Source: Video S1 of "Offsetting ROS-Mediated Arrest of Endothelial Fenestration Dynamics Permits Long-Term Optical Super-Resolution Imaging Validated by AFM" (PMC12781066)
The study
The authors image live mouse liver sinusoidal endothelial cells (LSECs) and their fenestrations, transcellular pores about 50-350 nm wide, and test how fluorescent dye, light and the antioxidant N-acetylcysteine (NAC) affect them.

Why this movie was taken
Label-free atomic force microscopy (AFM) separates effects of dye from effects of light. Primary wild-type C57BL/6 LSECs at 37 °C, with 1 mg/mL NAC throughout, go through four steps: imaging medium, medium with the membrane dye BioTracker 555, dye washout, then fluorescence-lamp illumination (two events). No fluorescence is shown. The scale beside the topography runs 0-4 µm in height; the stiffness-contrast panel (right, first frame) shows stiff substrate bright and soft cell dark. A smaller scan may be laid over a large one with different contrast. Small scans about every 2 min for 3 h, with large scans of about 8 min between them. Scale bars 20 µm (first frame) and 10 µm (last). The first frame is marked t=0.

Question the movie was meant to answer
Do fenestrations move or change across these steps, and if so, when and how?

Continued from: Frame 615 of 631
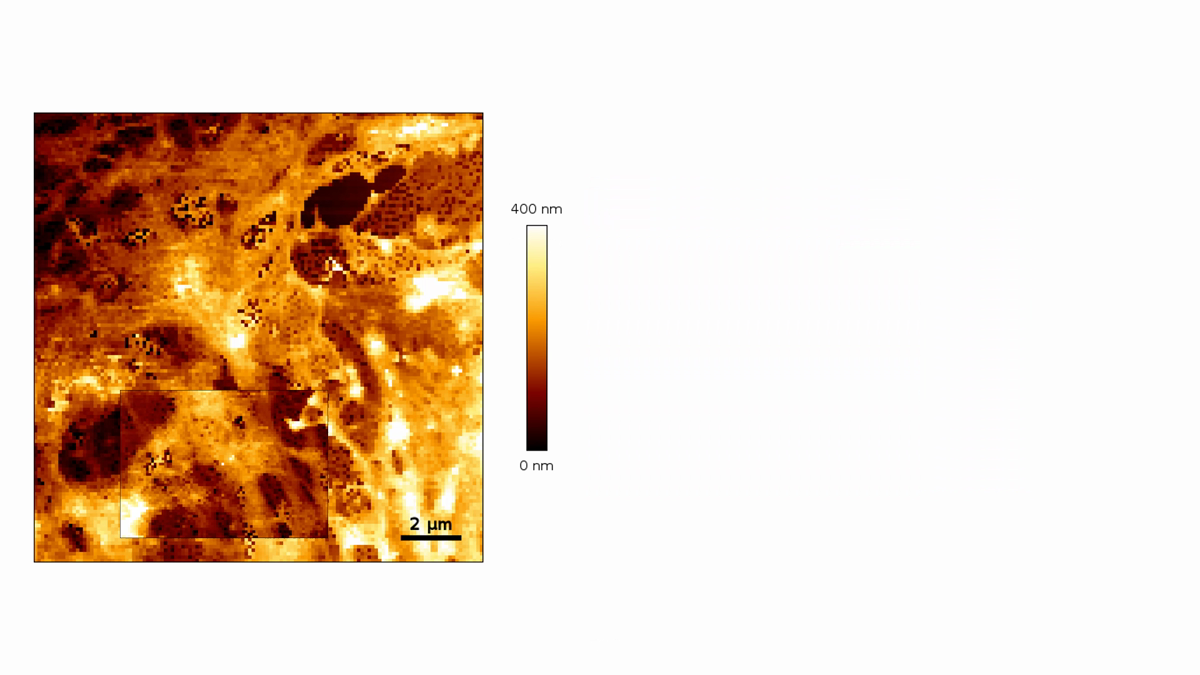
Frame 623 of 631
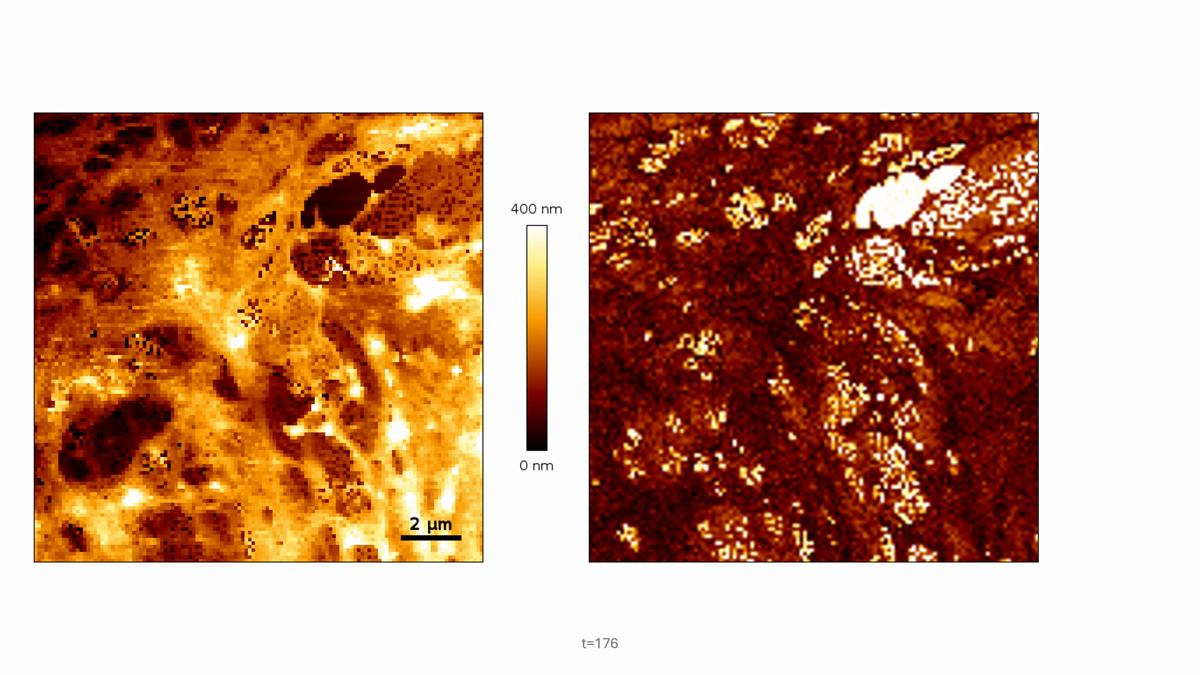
The cell still has open fenestrations late in the recording, at t=176, after all four illuminations, because many pit clusters match points far stiffer than the cytoplasm. The densely pitted plate is speckled with stiff points within a soft lattice, so it is probably a working sieve plate. The 2 µm opening beside it is uniformly stiff and reaches the bottom of the height range, which strongly supports a true gap over an intact thin floor. When it formed is unknown.

Low cytoplasm is not always open. An oval field almost 4 µm long stays mostly soft, with stiff points mainly near its margin, so it is probably thin but largely unperforated. Many shallow pits in raised cytoplasm also lack stiffness and may be closed or too narrow for the tip.

The surroundings are the previous wide scan, so they show no new movement. Fenestrations have therefore survived dye, washout and repeated lamp light in this cell, but without a no-NAC comparison the movie cannot show that NAC preserved them.

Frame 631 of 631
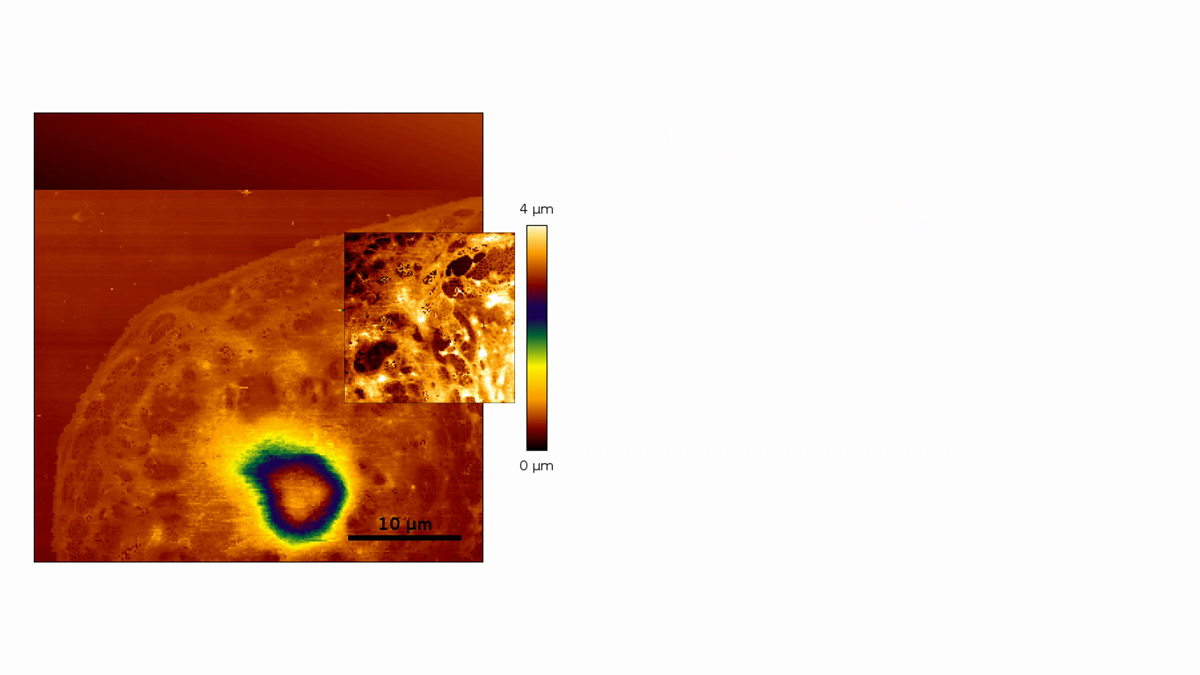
The free-edge cell still looks intact overall, with a smooth, spread margin and a nuclear dome rising past 3 µm on the colour scale. Its thin cytoplasm carries many low, pitted fields between raised strands, probably sieve plates, on several sides of the nucleus. If this wide scan was taken at the end, the cell neither retracted nor rounded up, and the remodelling was local. It carries no time, however, so an earlier scan cannot be excluded, and its featureless band contains no usable topography.

The inset repeats t=176 and adds no movement. It places the tracked patch between nucleus and margin, with the 2 µm gap roughly 5 µm inside the edge, so the gap is not a retracting border.

Across the movie, fenestrations regroup, open and close within minutes, visibly from t=29 in control medium, before any dye, and some remain open at t=176 after dye, washout and four illuminations. Actin-bounded strands probably guide this. No step stops the remodelling or abolishes the pores. With one cell and no no-NAC comparison, subtler effects of dye or light, and any protection by NAC, cannot be judged.

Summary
Liver sinusoidal endothelial cells filter plasma through fenestrations, pores that cross very thin cytoplasm and often cluster in sieve plates. In this free-edge cell, pits coincide with stiff points where the tip probably reaches the substrate, so many are probably open pores. Raised strands, probably containing actin, bound the plates.

The cell remodels this layer in every step. In control medium (t=0 to t=38, probably minutes) the plates hold their arrangement from t=13 to t=25, then shift and lose some open pores by t=29-31, and a 0.5 µm opening at t=37 is small pits again at t=38. With dye, one cluster becomes rows along ridges (t=47 to t=64) and open pores remain at t=71. After washout (t=78 to t=93) some plates gain open pores while others lose them. After the first illumination (t=93-96) broad plates become narrow rows by t=117 and pores reappear in cytoplasm that was raised and soft. The rows persist through the second illumination (t=117-123), and the main belt through the third (t=141-144). The belt shortens by t=157-160, after the fourth (t=148-154), as soft cytoplasm rises. Small openings still come and go to t=174, and open pores remain at t=176. The last wide scan, which is untimed, shows the cell still spread.

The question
The movie answers most of it. Fenestrations change: pore groups move, and stiff points at pits appear and vanish, over scans minutes apart (frames 65-129, 143-215, 247-301, 317-403, 413-481 and 497-607). They do so before any dye or light, as expected from other AFM work, in which about three quarters of fenestrations stayed open for less than 20 minutes (PMC7311612). Individual pores, only one or two pixels wide, are rarely traceable.

Captions divide the movie into control, rinsed and four numbered illuminations, and dye was added between t=38 and t=47. No step stops the remodelling or abolishes the pores. The stiff share of the fine maps falls from about 11 to 9% within the control step, is again about 11% in another patch after washout, and ends near 8%. Maps on either side of the two six-minute gaps with illumination resemble each other about as much as those across five- to six-minute gaps without it. The belt's retreat after the fourth illumination is the one suggestive loss, but local remodelling could explain it.

Small effects cannot be excluded, because the scanned patch changed when dye was added and probably again at washout. In the study's CellMask movie, by contrast, pores swell within about ten minutes of a 30-second illumination. That cell had a different dye, so the contrast does not prove protection by NAC.

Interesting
First, large openings may reseal quickly. Openings about 0.5 µm wide at t=37, in control medium, and at t=138 are replaced by small pores within a minute or two, and another, seen at t=168, is gone by t=174. Fused pores could be repaired locally; in other work micrometre-sized holes disappeared within about an hour as LSECs spread (PMC5554186). I am moderately unsure, because a blurred lattice could look similar. Faster, finer AFM, with and without blocking actin assembly, would test this.

Second, pores line up beside ridges, and these rows outlast single pores but break down when the ridge network does (t=117 to t=160). Actin tension could set where pores form. The association is fairly clear, its cause is not. The ridge breaks up across the third illumination and the belt retreats after the fourth, so repeated light might release that tension. AFM combined with an actin label, plus acute myosin inhibition and an unlit cell followed for the same time, would test it.

Third, some thin cytoplasm stays soft and largely unperforated, including an oval field almost 4 µm long at t=176. Thinness may be necessary but not sufficient, so pore opening could need a separate membrane or spectrin step. I am moderately confident, though pores too narrow for the tip could be missed. Sharper tips, or fixing the same cell for electron microscopy, would check this.

